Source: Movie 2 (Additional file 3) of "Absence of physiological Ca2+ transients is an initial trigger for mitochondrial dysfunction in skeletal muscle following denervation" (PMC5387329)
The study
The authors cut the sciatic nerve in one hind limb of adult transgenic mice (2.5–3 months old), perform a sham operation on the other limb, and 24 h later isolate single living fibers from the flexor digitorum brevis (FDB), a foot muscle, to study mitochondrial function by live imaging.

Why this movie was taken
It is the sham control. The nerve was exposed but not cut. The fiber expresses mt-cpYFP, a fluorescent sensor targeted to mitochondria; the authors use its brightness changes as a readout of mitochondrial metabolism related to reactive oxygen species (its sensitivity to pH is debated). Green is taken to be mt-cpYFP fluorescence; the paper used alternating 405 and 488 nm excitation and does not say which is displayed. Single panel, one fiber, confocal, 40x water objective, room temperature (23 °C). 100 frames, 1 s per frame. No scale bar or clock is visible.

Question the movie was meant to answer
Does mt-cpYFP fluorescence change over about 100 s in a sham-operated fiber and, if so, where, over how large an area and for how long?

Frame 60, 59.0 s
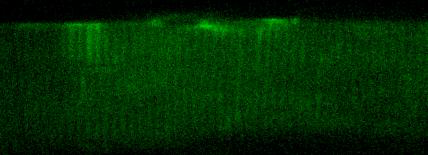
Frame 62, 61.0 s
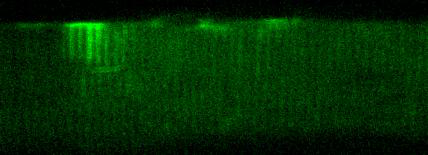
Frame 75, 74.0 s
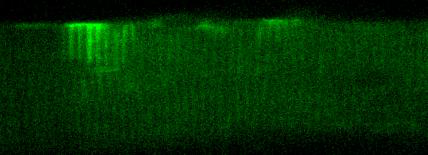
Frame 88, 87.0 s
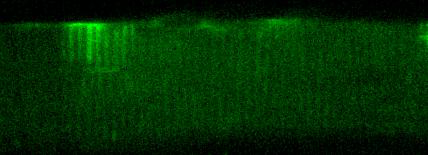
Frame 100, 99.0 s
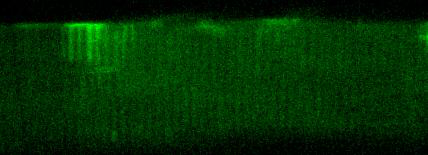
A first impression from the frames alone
Large mitochondrial group enters a sustained bright state instead of a brief flash. Seen: mt-cpYFP rises over about 4-5 s, the extent is complete by 62-63 s, and most of the gain (80-90% in the notes) remains at 99 s. Established: ordinary mitoflashes in mouse muscle last on the order of 10 s. Inference: the group is held in an altered matrix state (lasting alkalinization, lasting depolarization with an open pore, or a redox shift), not cycling through a standard flash. This happens in a sham fiber, so long events may belong to the baseline, or may reflect isolation or light stress.

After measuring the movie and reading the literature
A mitochondrial flash that does not switch off
In a control mouse muscle fiber, one patch of mitochondria nearly tripled in brightness within about four seconds and was still more than 80% lit when the movie ended 39 s later, whereas published average flash durations are about 8-20 s.

What cannot be tested comes first: the movie ends before this patch recovers, only one channel is supplied, and pH, redox, membrane potential and laser dose are unknown.

Mitoflashes are brief jumps in mt-cpYFP brightness, on average about 8-20 s in mouse muscle (PMC4589561; PMC2946926). In this sham fiber one large patch does something longer. From about 57 to 61 s it nearly triples in brightness, left rows about 2 s before right, and stays on. At 95-99 s it keeps 83% of its gain, and every row, the surface strip and the longitudinal band keep 78-87%. The rest of the fiber barely changes, nothing drifts and under 1% of patch pixels are clipped. The observation stands: at least 40 s.

I then counted events in all five movies with one rule. Of 37 that start inside a recording, 24 end inside it; 23 of these last 22 s or less, and the one at 32 s merges two peaks. Five last at least 40 s, two of them small fragments beside larger events. That leaves three: one here, one in the denervated fiber, one in the cyclosporin-treated denervated fiber. So it repeats in 2 of 4 other movies. It is absent from movie 4; movie 5 starts its events too late to tell.

Is this a long flash or another state? For a long flash: the cyclosporin movie holds flat-topped events of 13 and 22 s with abrupt ends beside the one of at least 55 s, which is already falling at the end. Against: none of the five long events is seen to end, and the switch-off rate of shorter events predicts 8.2 ends beyond 22 s where 1 is seen. The test is post hoc and patches are not independent, but it means the long events are a heavy tail or a second class. I put a delayed-ending flash at 55% and a separate lasting state at 35%. One cyclosporin-treated fiber with such an event weakens, but does not exclude, a cyclophilin-D pore.

The paper cites this movie for small sham events and reports unchanged mean durations. Its peak maps hide duration, and its sham trace recovers. No plateau is described in the passages read. The sham statistics imply an SD near 18.5 s, larger than the mean, so long events may already be in the data.

The nearest paper opened, PMC2946926, describes clustered flashes of about 20 s in the same fibers. What remains new is small: three unfinished long events in five fibers, and a caution that 100 s recordings cut them short.

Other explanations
1. A separate lasting state, as the first reader proposed (lasting pore opening or depolarization, redox shift, early injury by isolation or light): about 35%, raised after the event count. For: the gap between completed events (22 s, or the merged 32 s) and those of at least 40 s, 0 of 5 seen to end, fewer late ends than one rate predicts. Against: no displacement or loss of striation seen; shape like the completed flat-topped events; one such event in 1 CsA-treated fiber, which weakens but does not exclude a CypD-dependent pore. Laser dose not tested here; PMC2946926 reports similar flash properties in two successive 3 min series, with another sensor.
2. Overlapping flashes that look like a plateau: about 7%. For: merged or recurring peaks in movies 1 and 4. Against: residual SD about a straight line is 0.014 of the gain and all parts stay in step.
3. Display, focus, drift, clipping or bleaching artefact: about 3%. Against: stable fiber body, no drift, low clipping. Bleaching could explain part of the slow 17% fall.

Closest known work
Nearest: PMC2946926 (opened, passages): mouse FDB fibers, RPmt sensor; flashes of about 20 s, dF/F0 0.93, in clusters or 'active units', some large. Same: tissue, preparation, cluster geometry. Differs, and left as new: events of at least 40 s not seen to end, beside brief ones, in the same sensor and movie set; none in the passages read.
PMC4589561 (opened, passages): in vivo mouse muscle, FDHM 7.65 s, dF/F0 0.31; shorter and smaller.
PMC4506073 (opened, passages): zebrafish muscle; half-decay classes under 5 s, 5-10 s and over 10 s. Same: duration classes exist. Differs: species; no minute-scale plateau in the passages read.
PMC8304904 (opened, passages): altered CypD or butyrate changes mean flash width in mouse myofibers; means only.
PMC3981180 and PMC5331265 (opened, passages): flashes as matrix alkalinization tied to loss of potential, about 8 s; more buffering prolongs them; non-muscle cells.
PMC4802380: listing only, not opened.

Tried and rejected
Rejected: repeated frames, drift, clipping, global brightening, odd/even frame alternation (difference -0.01, no visible 405/488 interleaving). Went against my first reading: the pooled count shows no completed event of at least 40 s and fewer late ends than one switch-off rate predicts, so I lowered the 'ordinary long flash' reading from 70% to 55%. Limits of the count: threshold-based, one large event can split (movie 1), re-flashes can merge (movie 4), static bleaching regions were removed by dropping events already on at frame 1. Tile run lengths in a check over-count single events and the 3-D linker in a check merges events; neither is used for counts. One script stopped early; movie 1 was re-measured in a check. The sham SD of about 18.5 s (2.43 x root 58) is my own calculation from the paper's SE; it fits a long tail but does not prove one. The nucleus position was not tested. Searches cover openly licensed titles and abstracts only.

